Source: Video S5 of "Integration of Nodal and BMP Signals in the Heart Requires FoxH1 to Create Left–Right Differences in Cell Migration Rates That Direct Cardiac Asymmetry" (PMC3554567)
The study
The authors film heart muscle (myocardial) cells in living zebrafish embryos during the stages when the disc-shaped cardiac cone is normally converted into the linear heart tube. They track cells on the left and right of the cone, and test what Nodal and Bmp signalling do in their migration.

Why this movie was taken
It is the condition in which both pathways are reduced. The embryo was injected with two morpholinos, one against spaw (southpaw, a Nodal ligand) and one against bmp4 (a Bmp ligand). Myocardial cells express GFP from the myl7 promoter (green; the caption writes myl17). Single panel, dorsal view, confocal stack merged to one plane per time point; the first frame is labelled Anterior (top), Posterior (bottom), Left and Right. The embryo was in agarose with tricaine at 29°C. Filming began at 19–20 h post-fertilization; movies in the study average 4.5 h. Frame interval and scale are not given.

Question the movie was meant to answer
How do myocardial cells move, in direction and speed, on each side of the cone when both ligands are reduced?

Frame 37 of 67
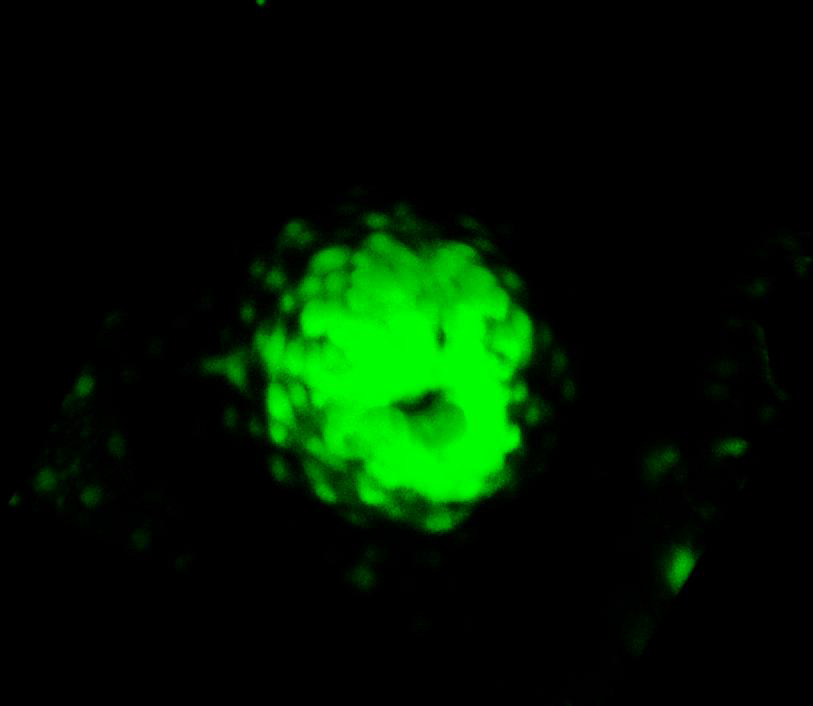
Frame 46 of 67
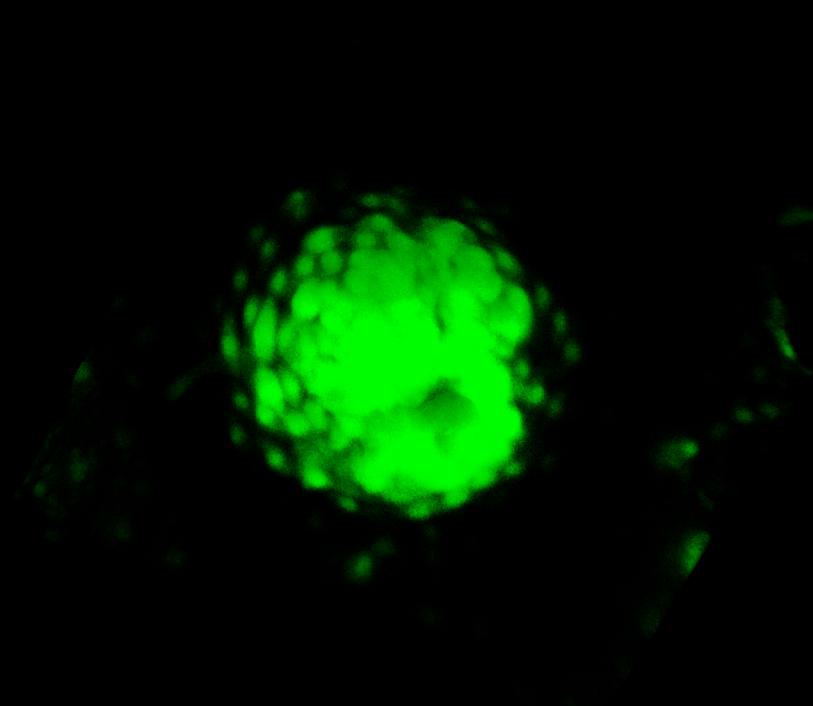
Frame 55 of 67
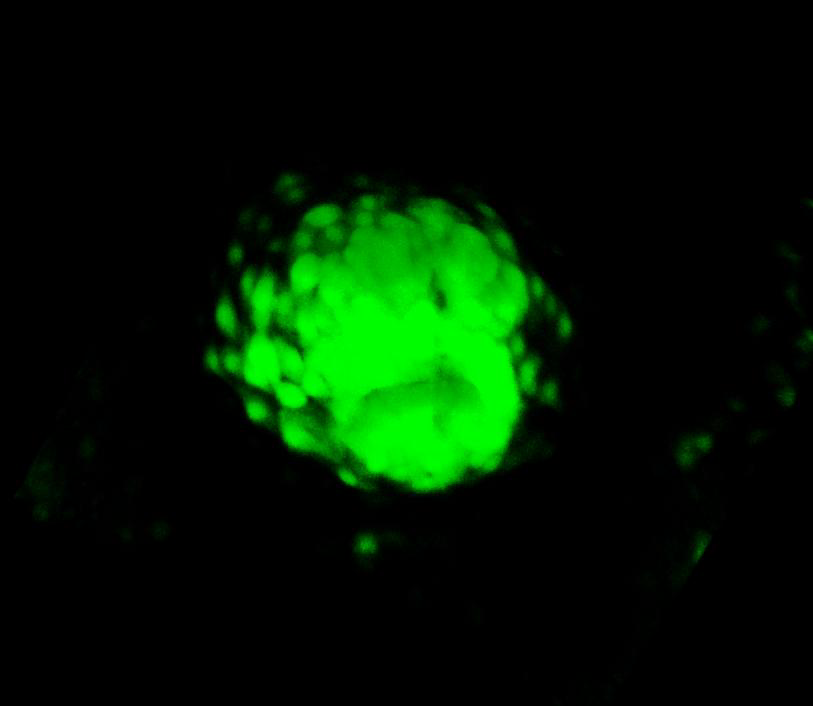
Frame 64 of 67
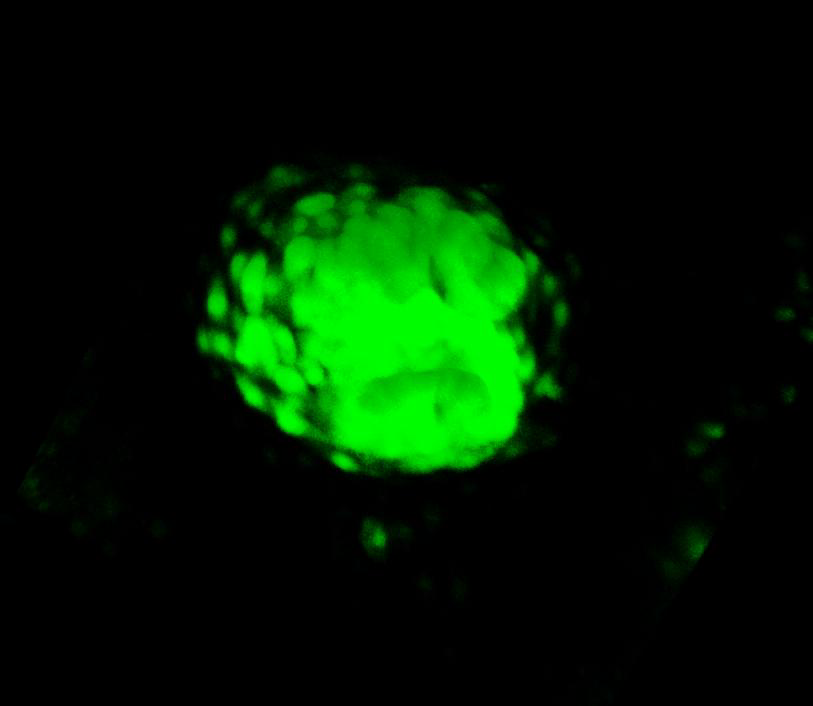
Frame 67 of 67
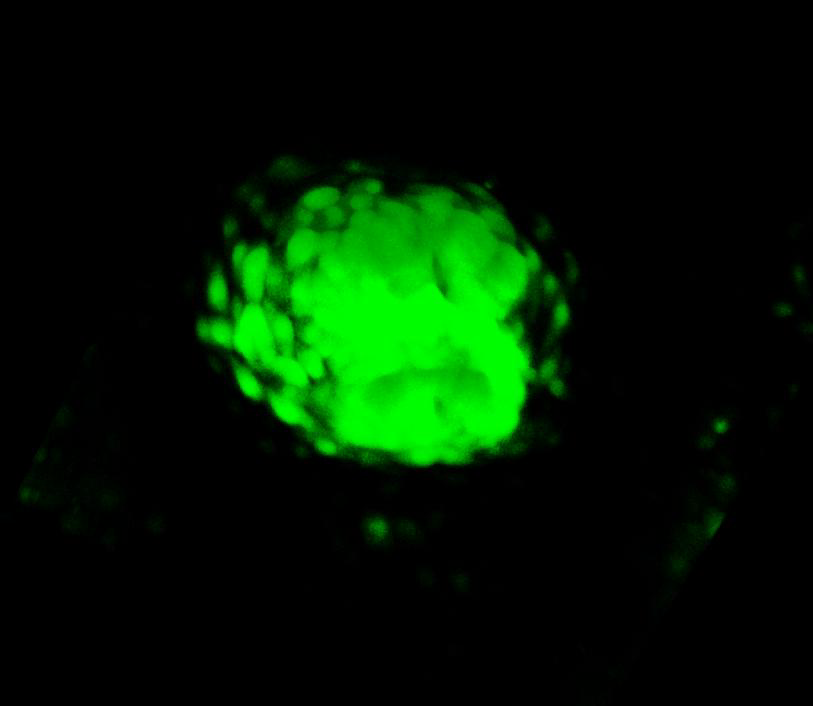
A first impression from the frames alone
A small dark notch behind the groove may be the missing posterior seam landmark, and it stays in line with the anterior slit. A small dark spot appears at the posterior side of the groove by about frame 46 and persists to frame 67. It lies nearly straight behind the seam slit throughout, and a fainter spot in the anterior lip falls on the same line between them. If it marks the posterior left-right border, it supplies a rotation test that the summary said was unavailable. In normal embryos that border shifts clockwise while the anterior border hardly moves; here the alignment does not visibly change. That would argue against rotation of the inner core even while the left rim leads. It could instead be a crease or a gap between cells unrelated to the seam.

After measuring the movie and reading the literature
Dark gap stays behind slit; boundary role untested
In one film of a zebrafish heart with both left-right signals reduced, a small dark gap behind the central groove stays almost straight behind the front midline slit, but no cell is labelled left or right, and the tissue around the two marks turns locally in opposite directions, so the film cannot show that the gap is the left-right boundary or that the core does not turn.

The missing test comes first. To call the notch the posterior left-right border one must know which cells come from the left. No cell in this film is labelled by side, so the test cannot be run. A second needed test, that the core does not turn, was run and is mixed.

Normally the zebrafish cardiac disc turns clockwise: its posterior left-right border swings from 6 towards 9 o'clock (8/8), while the anterior border hardly moves. The swing fails in 7/9 spaw morphants (PMC9492702). The first reader asked whether a late notch in a spaw + bmp4 double morphant supplies the same landmark.

The notch is there, in one embryo. An unseeded search finds it at x=436-440 in 12 of 13 sampled frames from 44 to 67. It grows from the groove floor and separates by about frame 56-58. Over 22 frames it lies 0.9 deg from straight behind the slit (SD 0.8), with a drift of about 2 deg in the clockwise sense. The lip spot is a weak third point.

Whole-core registration in the main film is between -4.5 and +1.7 deg for frames 44-67, while wild type gives +62 to +68 deg over its full length. All four Nodal-altered films lie between -13.3 and +10.2 deg, one with its sign dependent on radius. However, small windows in the main film disagree: the lip turns clockwise by 5 to 19 deg, the slit anticlockwise by 3 to 11, and the right of the core anticlockwise by about 10. Wild type over 21 frames gives 3.5 to 18.6 deg, so the lip value is not small. I therefore withdraw a rigid, turn-free core. What remains is that two marks stay aligned while the tissue deforms; the net whole-core turn is low.

Position near the midline is an inference. Early patches move right at x=470-510 and left at x=350-430; the divide is 10-30 px right of the notch, and later tracks show no clean divide. An early left-rear cleft shifts left from 13 to 18 deg by frame 17, though a right-hand ridge moves the opposite way. Each sampled late frame holds 12-17 dark spots, so chance alignment remains open.

The source paper reports similar left and right speeds and midline jog in 4/5 double morphants. Figures 1-4 were viewed; Fig 1F shows center cells going forward and Fig 3J-L shows the fixed double morphant, without a notch identified. No passage read reports this alignment. The new part is small: one aligned mark, in one film, of unknown cellular identity. Labelling one side in several embryos would decide.

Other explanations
1. The notch lies on the posterior left-right border (about 25%; can hold together with the best explanation). For: aligned with the anterior seam slit, near the early divide. Against: no side label; not identifiable before frame 40; back-tracking a patch reaches plain lip tissue at x=431-440. 
2. The posterior border is the cleft at the left rear of the early ring (about 15%). For: a true gap from frame 1, left of the slit line by 13 deg at frame 1, 18 at frame 17, about 23 by frame 30 in the kymograph, a clockwise shift. Against: a right-hand ridge moves the other way (about -2 to +17 deg), which suggests splaying; automatic picks jump from frame 21. 
3. A gap between cells aligned by chance (about 25%). For: 12-17 dark spots per sampled late frame; one embryo; spaw MO has a posterior-left hole off the midline. Against: the notch is the main dark spot in the lip and stays aligned over 22 frames. The chance of alignment was not calculated. 
4. The inner core does turn or shear in part (about 40% for some real local turning). For: lip +5 to +19, slit -3 to -11, right -10 deg. Against: whole-core fits near zero or slightly anticlockwise; local fits may follow changing groove shape, not cell movement. 
5. Display or compression artefact (<5%). Against: up to 84 grey levels of contrast, moving with tissue.

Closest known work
PMC9492702 (Kidokoro 2022; opened by keyword passages): wild-type posterior left-right border moves from 6 to 7 o'clock by 5 h and 9 o'clock by 9.5 h (8/8), anterior border hardly moving; the shift fails in 7/9 spaw morphants, with no rotation of the tube. Same: stage, view, spaw knockdown. Differs: border defined from tracked cells of known side; spaw alone. What is left as new: only the notch and its alignment in one spaw + bmp4 double morphant, with border identity unproven. 
PMC3554567 (source; opened): same film; no rotation angle or notch in passages read. 
PMC12539208 (opened by keyword): Nodal-driven clockwise cone rotation, Nodal with FGF; no such landmark in passages read. 
PMC3183088 (listing only; not opened): Bmp and Nodal regulation of lefty1.

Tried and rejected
My first reading, that the core moves forward as a rigid body without turning: withdrawn, because fits on small windows give +19 to -11 deg. Tracing the notch before frame 40: unseeded picks scatter. Lip spot as third point: drifts and fades. Early outer cleft as a rotation marker: both sides splay and automatic picks jump. Annulus 80-140 px as a rim test: +0.5 deg, does not separate sides. Left rim leading: the mask at threshold 120 extends from the slit 117 to 242 px on the left and 71 to 95 px on the right (frames 1-67); this is only extent, affected by brightening and label text in frame 1, so not proof of faster left cells, but it does not support simple symmetry.

